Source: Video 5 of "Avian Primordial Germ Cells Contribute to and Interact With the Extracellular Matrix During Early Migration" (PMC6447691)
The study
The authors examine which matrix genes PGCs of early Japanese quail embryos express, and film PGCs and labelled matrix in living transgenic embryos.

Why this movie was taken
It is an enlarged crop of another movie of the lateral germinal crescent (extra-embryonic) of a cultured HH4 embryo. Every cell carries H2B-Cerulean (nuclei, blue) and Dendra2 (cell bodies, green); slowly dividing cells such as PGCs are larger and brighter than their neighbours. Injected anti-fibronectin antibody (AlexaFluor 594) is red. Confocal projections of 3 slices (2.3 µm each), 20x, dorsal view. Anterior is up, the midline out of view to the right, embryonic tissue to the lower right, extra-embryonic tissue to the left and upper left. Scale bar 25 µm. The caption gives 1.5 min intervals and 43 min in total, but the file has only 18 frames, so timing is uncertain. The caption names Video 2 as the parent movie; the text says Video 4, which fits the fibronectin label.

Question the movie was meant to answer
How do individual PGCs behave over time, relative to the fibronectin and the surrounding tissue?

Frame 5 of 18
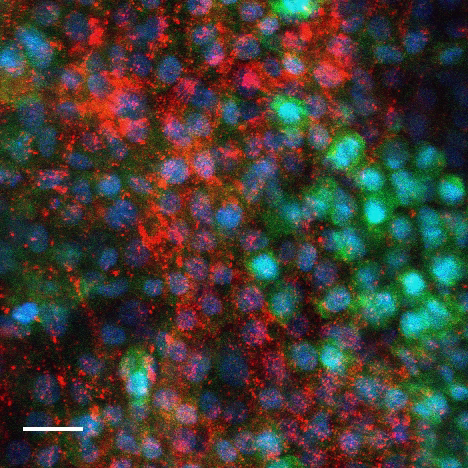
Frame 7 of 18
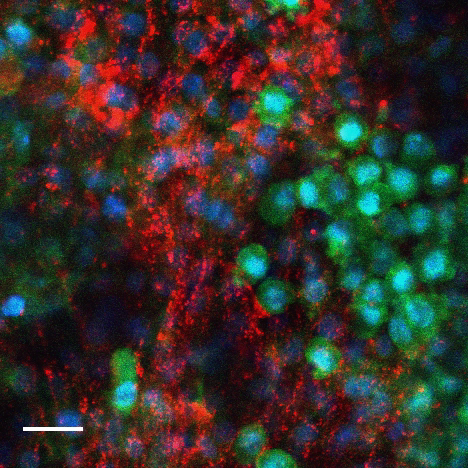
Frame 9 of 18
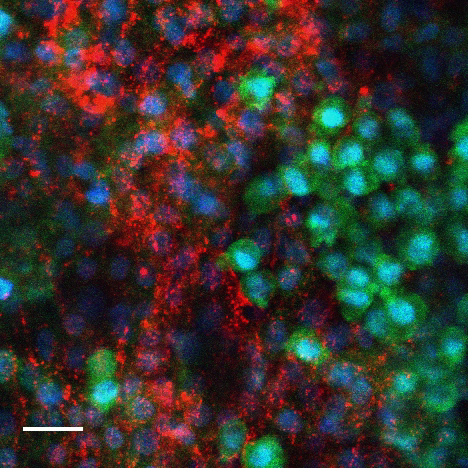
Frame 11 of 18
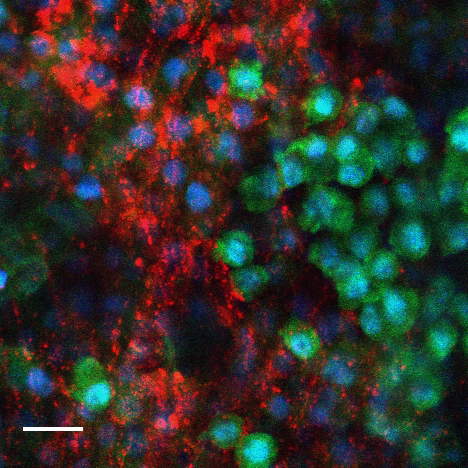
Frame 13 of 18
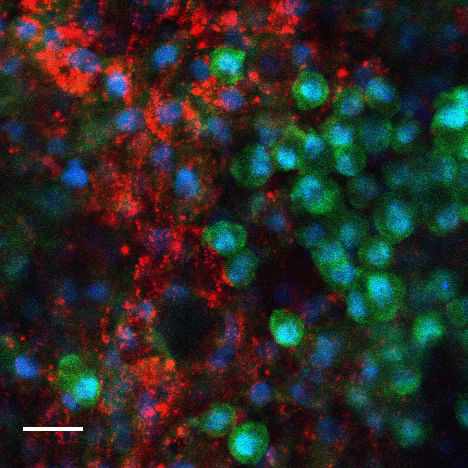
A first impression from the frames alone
A cell that follows the lateral part of the tissue drift but almost none of its anterior part. By rough reading of the panels, this cell is carried laterally about as far as its surroundings, yet its anterior-posterior position in the camera view hardly changes, while nearby nuclei, including a lone nucleus just lateral to it, move steadily anteriorly. Crawling could produce this only if its posterior speed nearly matched the anterior drift for many frames. Another possibility is that the cell grips a neighbouring layer that does not share the anterior drift, so the tissue slides past it. Its nucleus stays at the posterior end with a Dendra2-rich lobe behind, as expected either for nucleus-forward migration or for a cell dragged out between two layers. The near-cancellation is seen; the anchoring is inference.

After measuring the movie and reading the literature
Germ cell stays behind as matrix drifts forward
In one quail embryo, one bright, probable germ cell was carried sideways with its surroundings but not forwards; some nuclei just behind it also barely moved forwards for part of the movie, so crawling, being held, or a mix of both could explain it.

One cell, in one embryo, stays at one anterior-posterior level while its surroundings drift forwards. Video 5 is a same-scale crop of Video 4, where I tracked it. In frames 5-18 its nucleus moved 78 px laterally and 9 px posteriorly. Fibronectin around it moved 60 px laterally and 61 px anteriorly; nuclei within 150 px moved a median 86 px laterally and 50 px anteriorly. It slipped about 70 px, 29 um, through the fibronectin. It was the only one of 18 to 57 bright tracked cells in each of five intervals with under 12 px net axial movement; these cells are not verified germ cells.

The cause is untested: a three-slice projection offers no depth-resolved tracks, actin reporter or myosin block. What can be said is that the surroundings do not move as one. In frames 5-13, 8 of 19 nearby nuclei, all posterior to the cell, moved between +1 and -15 px along the axis; the other 11 advanced 21-58 px. An overlay shows such tracks following nuclei. In Video 3, of the same region, nuclei posterior to an elongated bright cell advanced less than fibronectin (-9 against -33 px) and that cell did not advance. So a slow population, as the anchoring idea needs, is present nearby.

Yet the cell does not simply share its motion. None of the 19 neighbours moved as far posteriorly, 1 of 19 matched its vector, and the fitted flow at its position predicts a 21 px advance. Its steps follow its neighbours' weakly (slope 0.33 +/- 0.30). In frames 11-17 all 16 tracked nuclei advanced 9-46 px and the cell 4. Slip against the posterior nuclei is uneven, 11 px in frames 5-13 and 37 px by frame 18. One burst follows extension of the posterior tip, after which the nucleus moves into that end. This resembles intermittent motility, but it is a single event, and the slip hardly reverses.

I favour a mix of non-uniform flow and irregular posterior motility (45%), over mainly individual motility (30%), holding by a layer (17%) and artefact (8%). Focus moves and the slow nuclei fade, so late comparisons are thin.

There is no independent repeat: the Video 1 doublet moved with its fibronectin, and Video 6 gave no comparable cell. The paper already describes erratic germ cell movement against flow; its one opened figure, Figure 10, shows another cell. What is left as new is the numbers for this cell and the slow nuclei beside it.

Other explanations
(a) Mainly individual motility against the local flow: about 30%. For: residual +32.7 px in frames 5-13 from the leave-one-out local flow; bursty slip; posterior tip extends first. Against: part of the apparent cancellation vanishes beside the 8 slow posterior nuclei; slip is persistent.
(b) Held by a layer lacking anterior drift (first reader): about 17%. For: slow nuclei exist; cell ends stay within about 3 px in frames 6-9; weak step coupling would also fit a separate stationary support. Against: in frames 11-17, 16 of 16 tracked nuclei advanced while the cell hardly did, and fibronectin advanced at every step, so a still slower unseen layer is needed.
(c) Focus, projection or tracking artefact: about 8%. The cell is plain in all frames and the mismatch is far above tracking jitter, but focus moves, slow nuclei fade, and late comparisons use 6-14 posterior nuclei per step.
(d) Stage drift: cannot produce it, as structures in the same frames move differently.

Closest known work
Nearest: PMC6447691 (opened; the source): reports in words that individual PGCs move erratically against tissue/ECM flow. Left as new: numbers for one cell, and slow posterior nuclei that diverge from fibronectin.
PMC7511600 (opened at passages): review stating that part of the ECM moves with cells, that cells travel little relative to it, and that motion relative to it appears random. Same: cell motion judged against moving matrix. Differs: mesendoderm/mesoderm, not PGCs.
PMC10110502 (opened at passages): zebrafish PGCs keep speed across germ layers while changing protrusions. Differs: fish; no anterior-posterior cancellation or anchoring in the passages read.
PMC9017232 and PMC3365023 (seen only as search listings): avian epiblast migration at 70-110 um/h; ECM texture in early amniote embryos. Neither concerns PGCs as listed.

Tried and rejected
Block matching near the cell in the crop: biased by the fixed scale bar. Step regression on neighbours: slope 0.33 +/- 0.30, below 1 by about two standard errors and not distinct from 0; it does not support riding and cannot prove anchoring. First Video 3 run had too few tracks and crashed; a larger search window helped, but the local fit there was often undefined near the cell. Video 6 outlier (up to 106 px residual) was a small blue nucleus, so it is not evidence about PGCs. The brightness picker in Video 1 jumped between objects, so only start and end positions were used. Video 3 cell identity: unresolved. Speeds per minute are not given, since 18 frames do not fit 43 min at 1.5 min.

